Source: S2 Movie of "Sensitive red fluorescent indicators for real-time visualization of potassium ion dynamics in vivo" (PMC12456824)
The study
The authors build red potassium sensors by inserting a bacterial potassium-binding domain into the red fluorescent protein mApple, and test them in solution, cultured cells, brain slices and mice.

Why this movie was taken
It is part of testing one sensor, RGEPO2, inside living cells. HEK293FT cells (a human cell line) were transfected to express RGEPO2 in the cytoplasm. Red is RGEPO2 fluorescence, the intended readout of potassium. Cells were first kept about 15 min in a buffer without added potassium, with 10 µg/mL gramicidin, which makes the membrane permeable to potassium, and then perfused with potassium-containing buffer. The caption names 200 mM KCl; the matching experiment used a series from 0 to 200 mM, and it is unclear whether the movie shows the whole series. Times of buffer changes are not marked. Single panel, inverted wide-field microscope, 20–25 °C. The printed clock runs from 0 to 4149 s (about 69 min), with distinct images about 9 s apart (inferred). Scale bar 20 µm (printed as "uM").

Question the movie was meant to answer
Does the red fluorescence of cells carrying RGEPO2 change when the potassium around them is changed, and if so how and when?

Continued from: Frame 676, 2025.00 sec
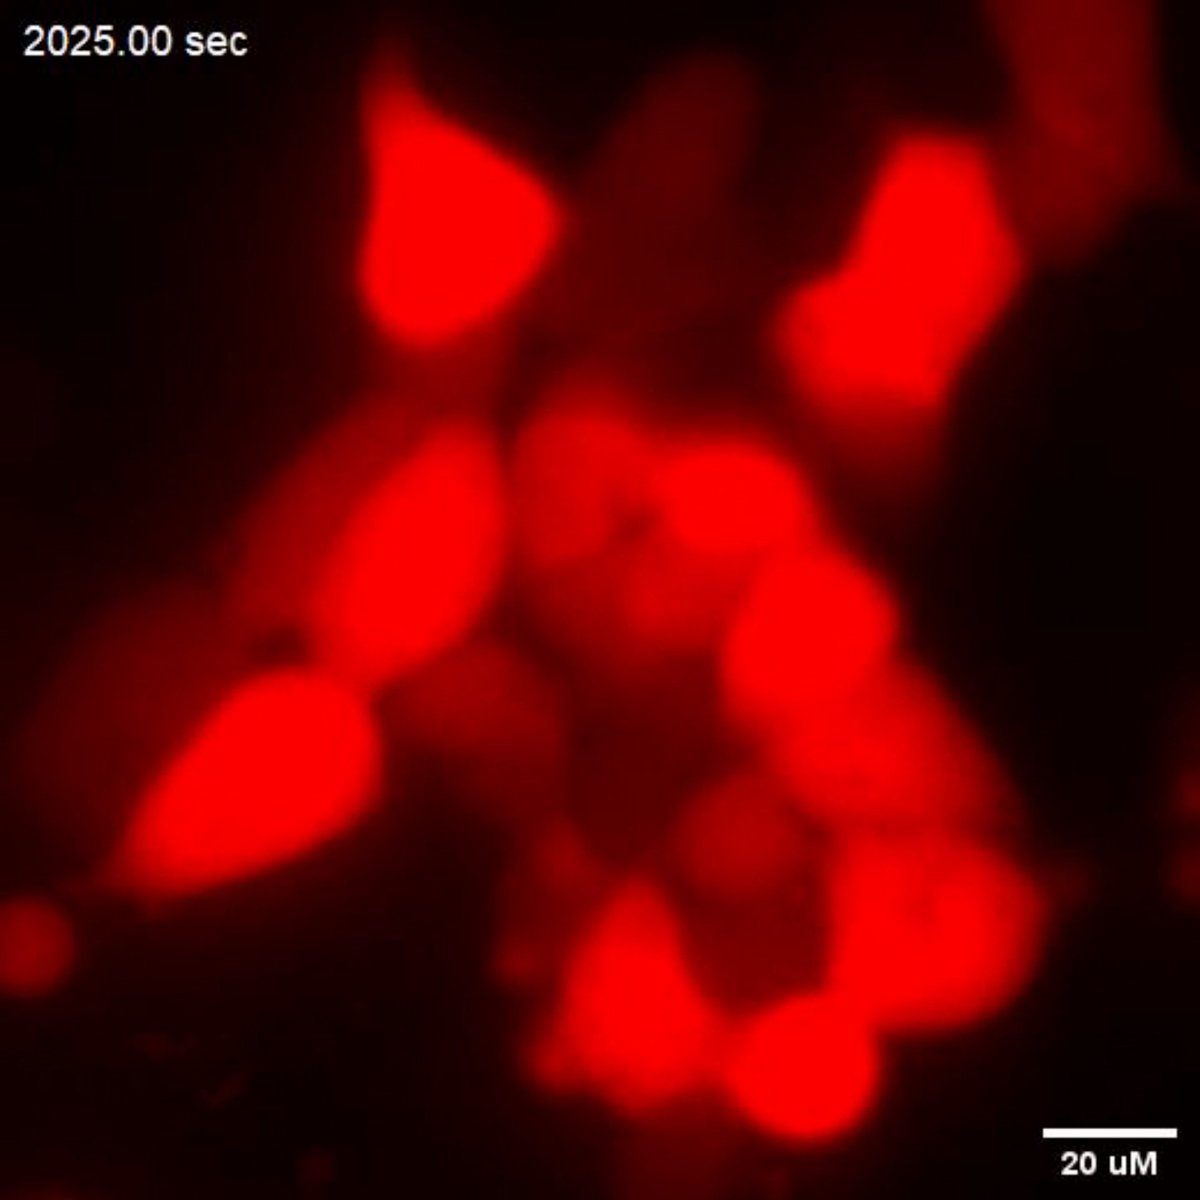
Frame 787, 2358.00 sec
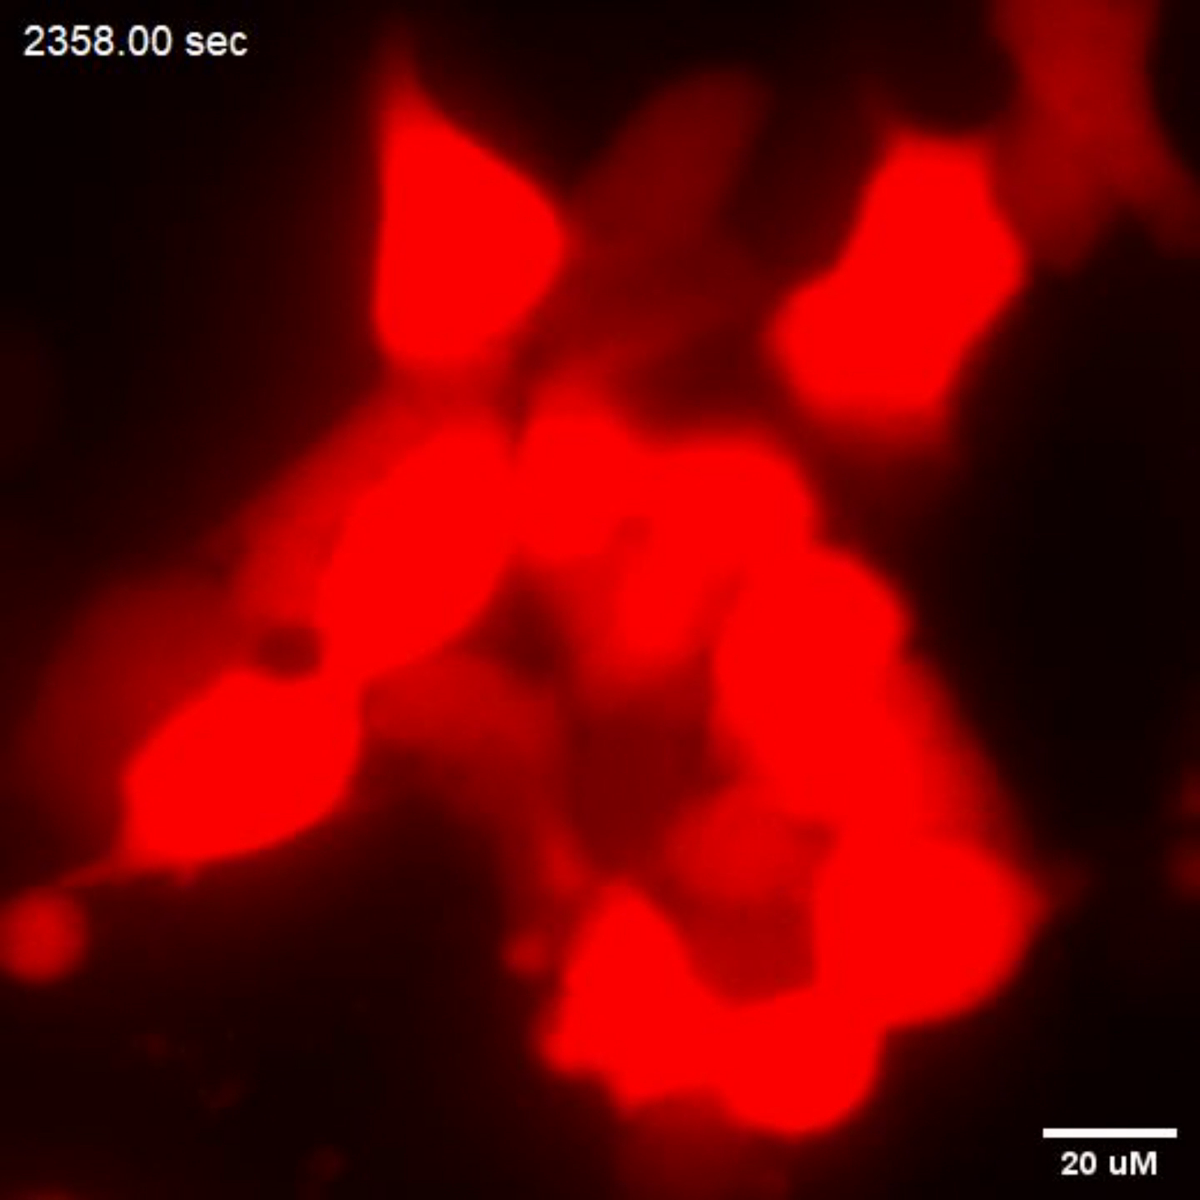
The cells brighten strongly again, so RGEPO2 was still below its maximum. The signal is nearly flat to 2079 s, rises by 2133 s, climbs further through 2187 and 2250 s, about 30% in all in dim cells, then largely holds. Dim cells beside the spindle-shaped cell and inside the group rise clearly, whereas the bright ones are clipped. More potassium entering through gramicidin and binding sensor remains the best explanation, probably after one or more increases in the bath.

Unlike the recent steps, this one comes with a shape change. From about 2187 s, the spindle-shaped cell contracts and becomes more angular, the space beside it opens, and its thin tail is plainly exposed. This looks more like shrinkage than continued swelling. If KCl was added without removing other salt, the stronger osmotic pull would draw water out. Shrinkage would concentrate the sensor and add to the brightness, but seems too small to explain the broad rise. A pH change could also contribute. No further cell bursts.

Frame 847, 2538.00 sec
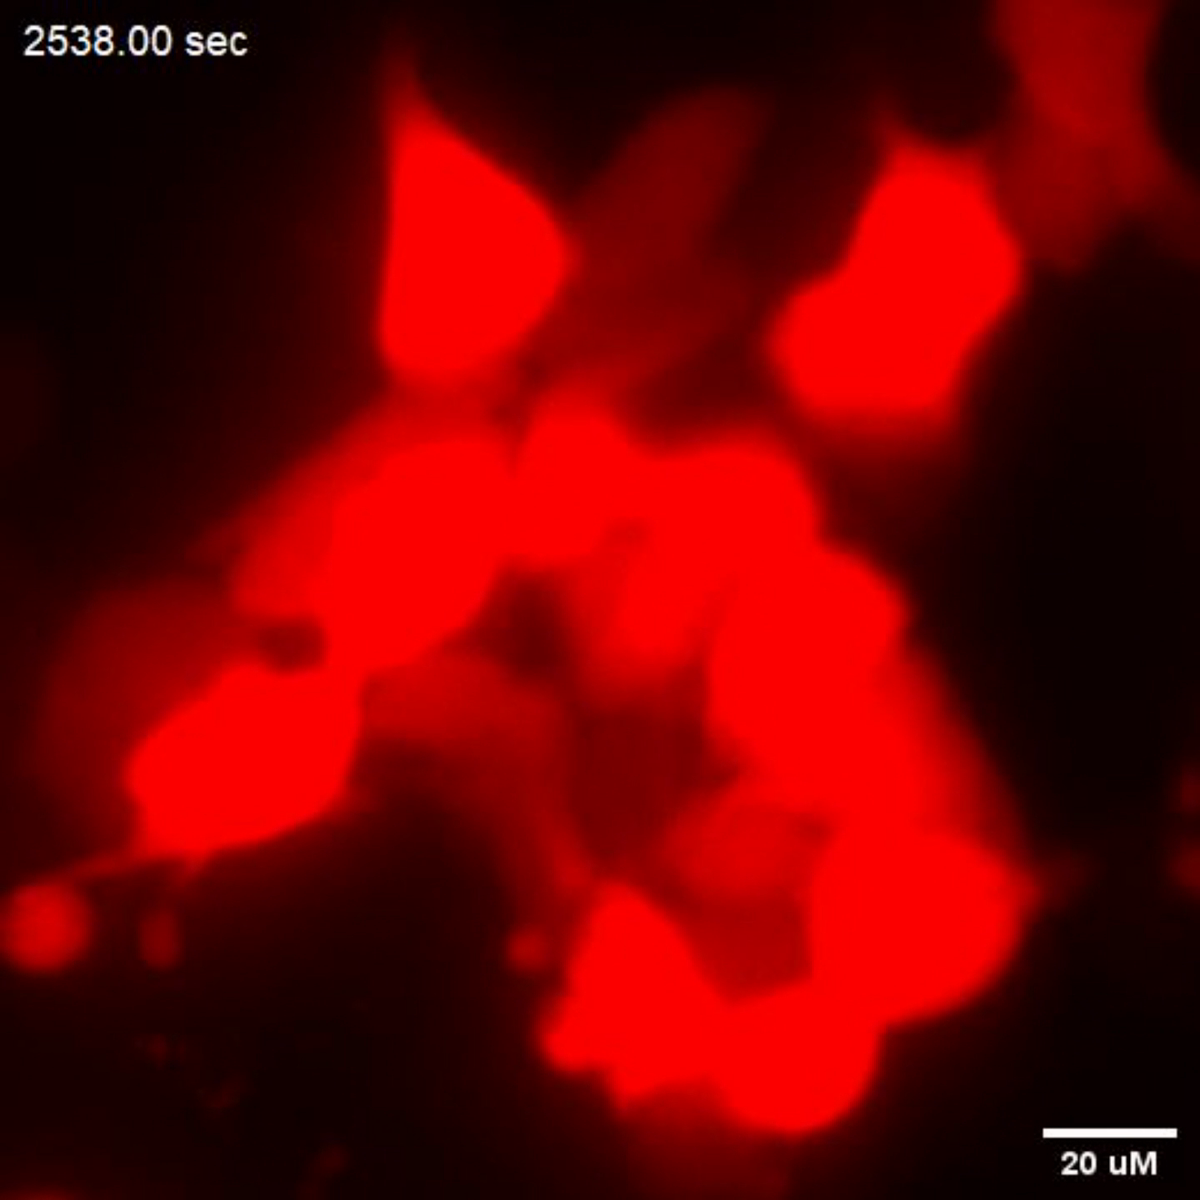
The cells hold the level reached after the last rise: RGEPO2 in dim cells stays within about 1–2% from 2358 to 2538 s, with no new shared response yet. Cytoplasmic potassium has probably stayed balanced through gramicidin with an unchanged bath. At 2538 s only small structures look brighter, notably the rounded body near the spindle-shaped cell's tail; a gain confined to a few small places is more likely a change in focus or shape than potassium entering every cell.

Shape does change on this plateau: the spindle-shaped cell draws in slightly, and the bright cells at the far side of the group pull back at their edges. Continuing water loss into a saltier bath would do this, and so would contraction of the cortex. Because the dim cells' signal stays flat meanwhile, any concentration of the sensor must be small.

By 2475 s, a small sensor-containing body also appears below the spindle-shaped cell's tail, and it grows more distinct by 2538 s. It is probably a bead on a fine process or a shed bleb, though a drifting fragment is possible. No further cell bursts.

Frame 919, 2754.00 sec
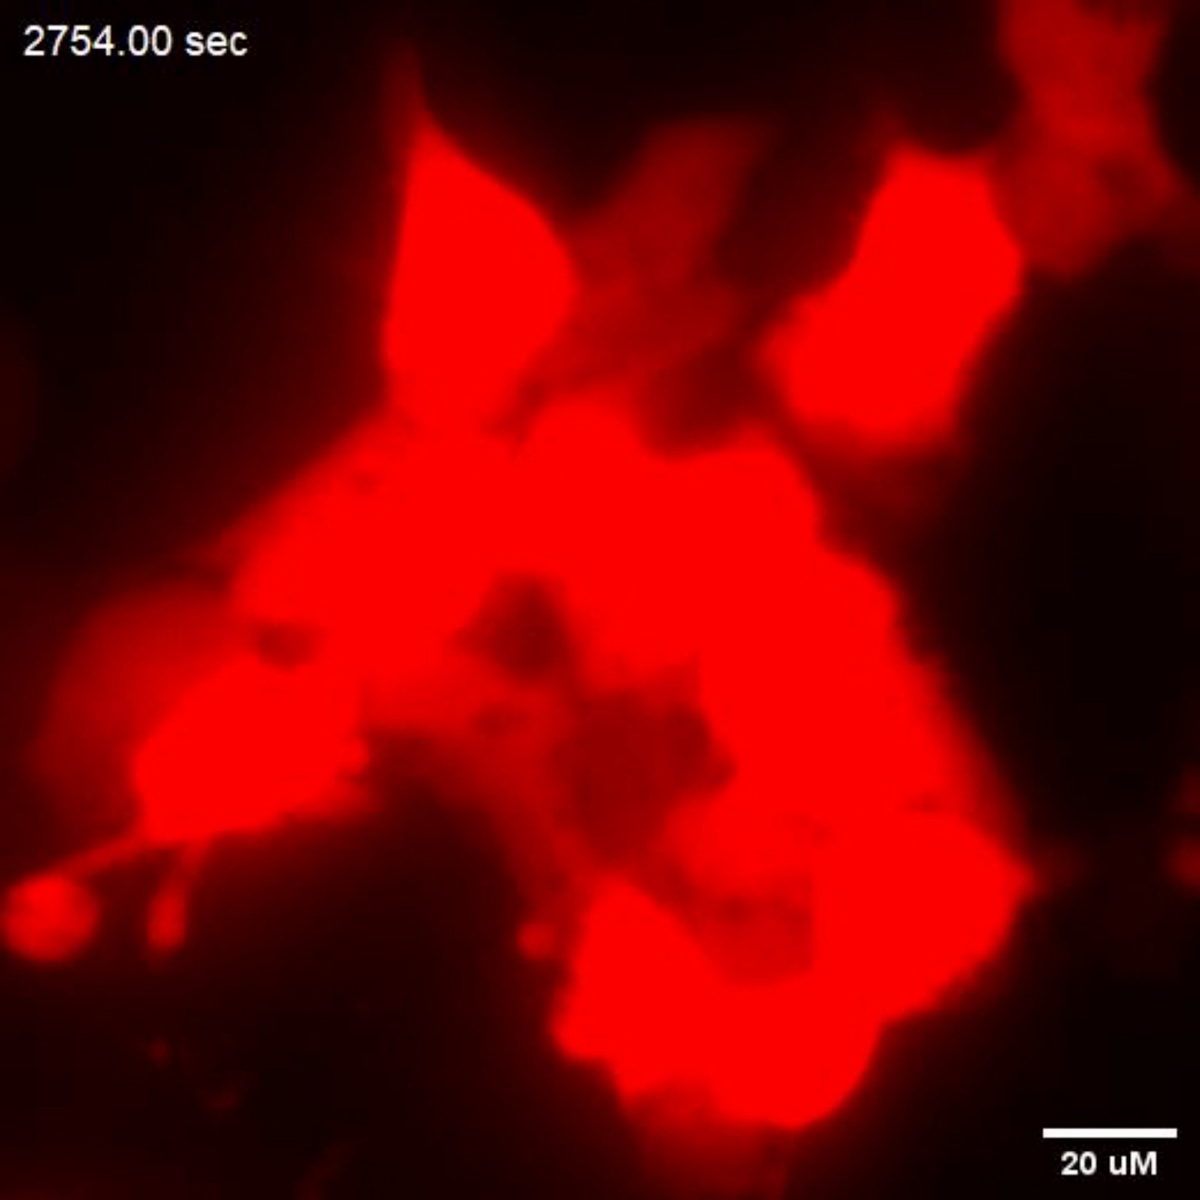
The cells respond once more. RGEPO2 starts to rise across the group just after 2538 s, is about 12% up in dim cells by 2574 s, and keeps climbing to a little over 20% by about 2650 s before holding. The dim cells around the central gaps rise with the rest. This fits another rise in bath potassium, with gramicidin letting the cytoplasm follow and more sensor binding. Most large cells are now clipped, so their apparent merging is a display effect and any sensor plateau must be judged from the dim cells.

The cells probably lose water as well. The tapered cell above the group narrows, dim neighbours draw in, and several margins become scalloped, as expected if added KCl makes the bath hyperosmotic. Shrinkage would concentrate RGEPO2 and may account for part of this step. Small dark spots sharpen inside dim cells, perhaps nucleoli or vacuoles, though a focus shift could reveal them too.

The small body below the spindle-shaped cell's tail now joins that cell by a visible stalk, favouring a bead on a process over a drifting fragment. No further cell bursts.

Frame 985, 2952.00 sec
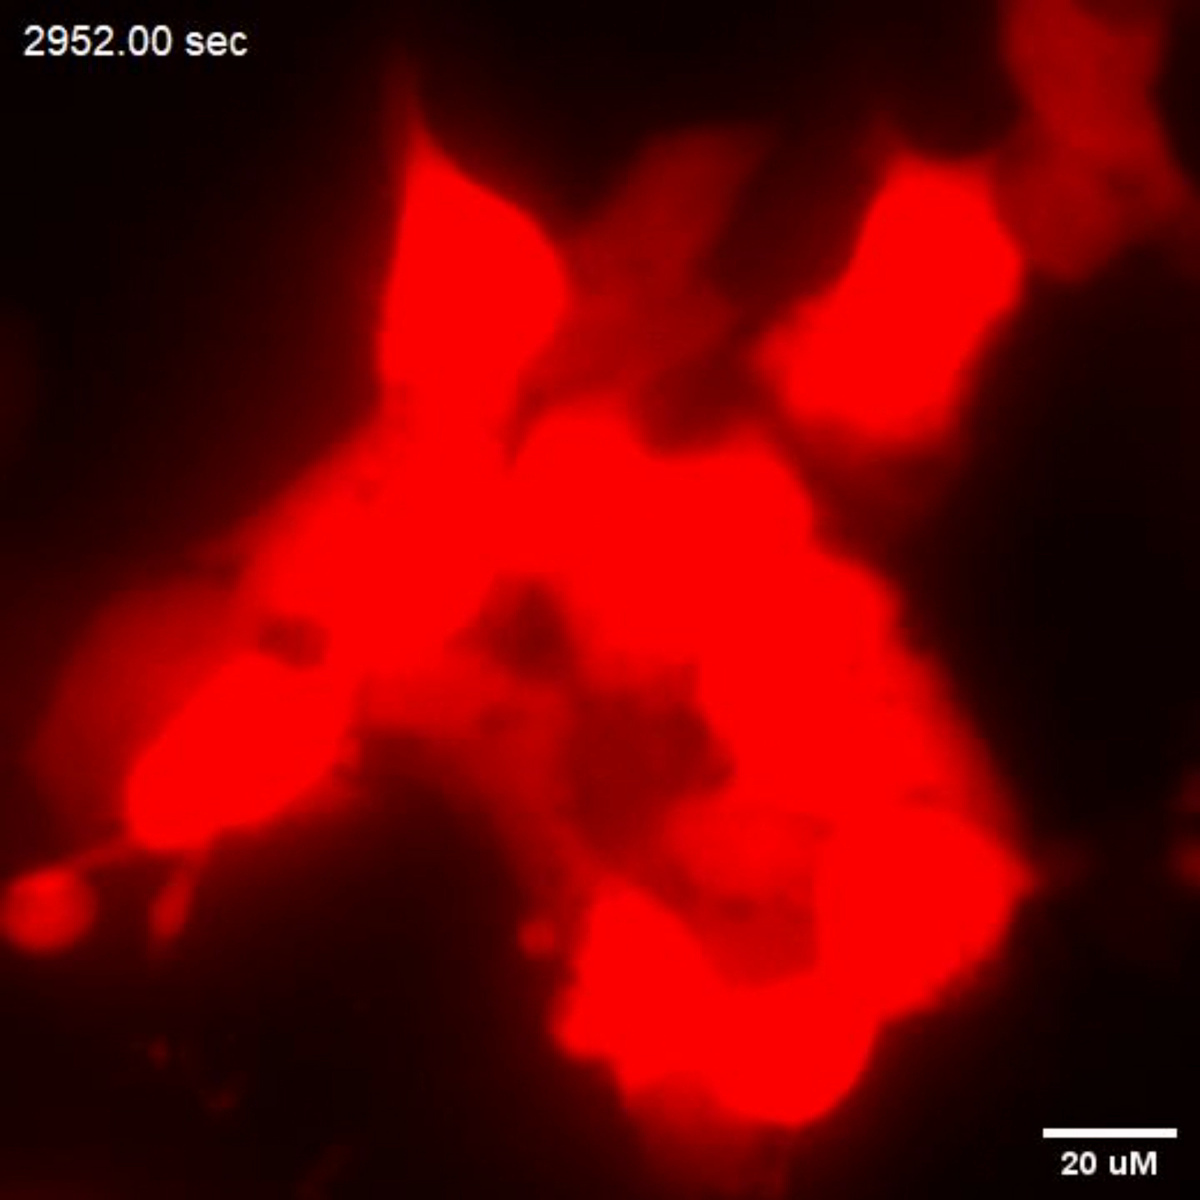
The cells hold near the level reached after the last step, then lose a little signal: RGEPO2 shows no lasting shared rise, and the dim cells behind the tapered cell and around the central gaps are slightly fainter by 2952 s. With gramicidin still conducting, cytoplasmic potassium has probably equilibrated with an unchanged bath. Slow bleaching could explain the small sag without potassium falling. Most bright cells remain clipped, so the plateau again cannot show whether the sensor is saturated.

Shape continues to adjust slowly. The spindle-shaped cell becomes narrower and smoother and shifts slightly toward its tail, while the gap behind it opens, and a cleft deepens between the tapered cell and its rounded neighbour. Lingering water loss or loosening contacts would do this, although dimming also makes clipped margins appear to draw in, so shrinkage is only part of a possible explanation. The bead stays tethered to the spindle-shaped cell's tail as the process shifts with it, and no further cell bursts.

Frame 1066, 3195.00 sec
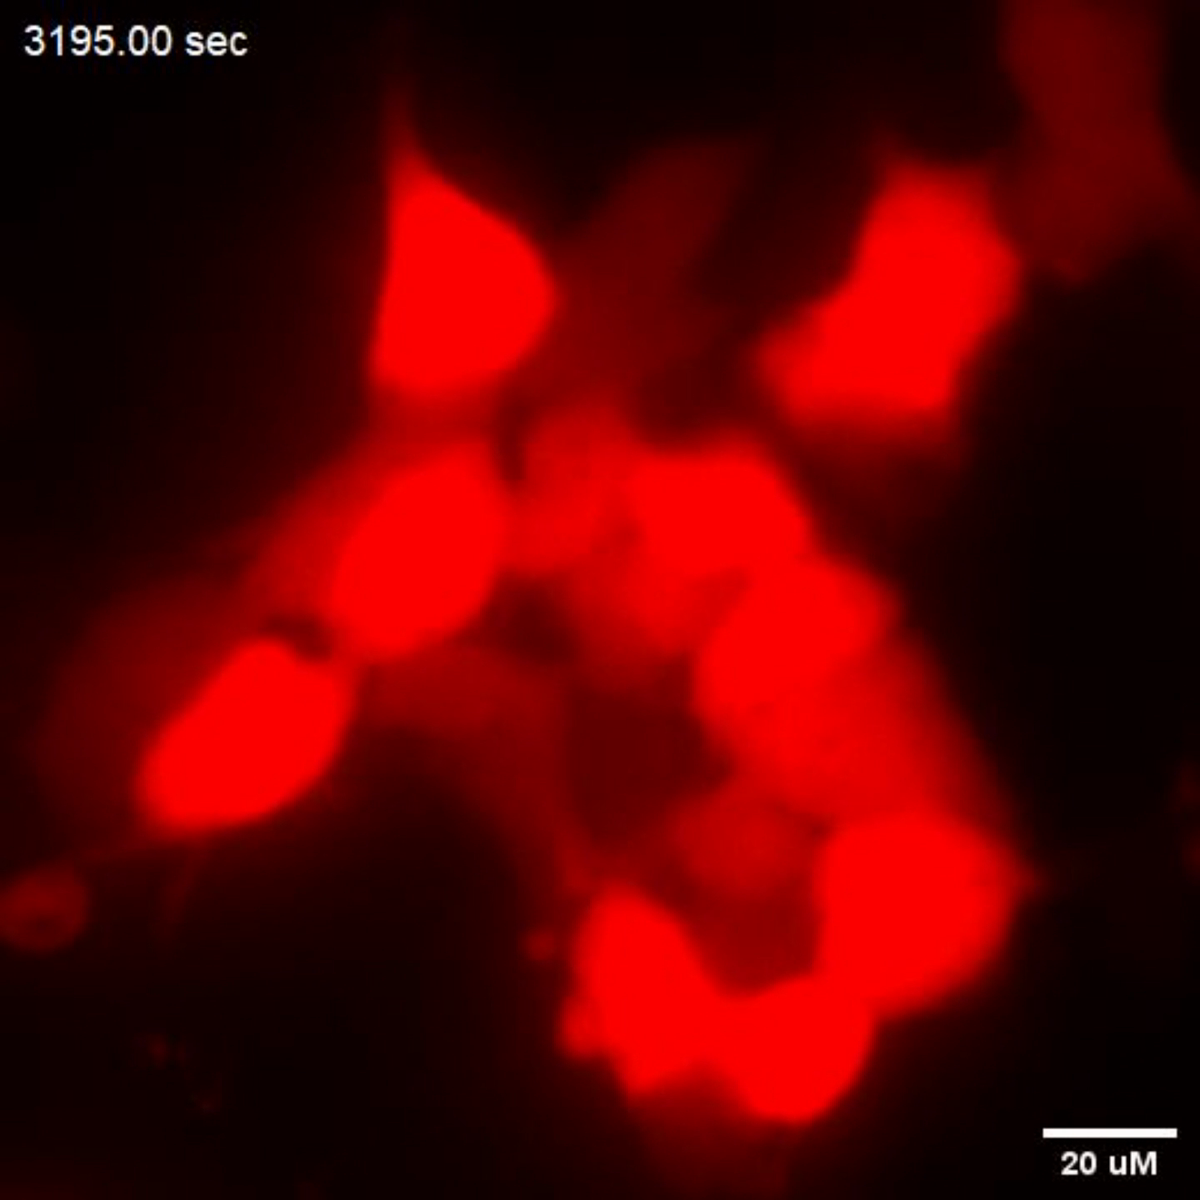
The cells are now losing RGEPO2 signal together, the first large shared fall since potassium responses began. The signal is level or very slightly up to 2997 s, turns down at about 3006 s, and falls without a clear plateau to 3195 s, by about a third in dim cells. Dim cells behind the tapered cell and inside the group darken too, so the fall is not a clipping effect. The likeliest cause is a return to low-potassium buffer, with potassium leaving through gramicidin and unbinding from the sensor, though no switch is marked. Bleaching alone should not accelerate so sharply after near-flat plateaus. Acidification, or dilution as water re-enters in a less concentrated bath, could contribute.

As clipping recedes, the merged mass resolves into separate rounded cells, confirming that fusion was only apparent. Their narrower bright cores are therefore not proof of shrinkage. The dark spots inside dim cells blur, through swelling or defocus, and the tethered bead nearly vanishes. The cell bodies retain sensor while fading in parallel, which argues against sudden lysis, but slow protein leakage cannot be excluded.

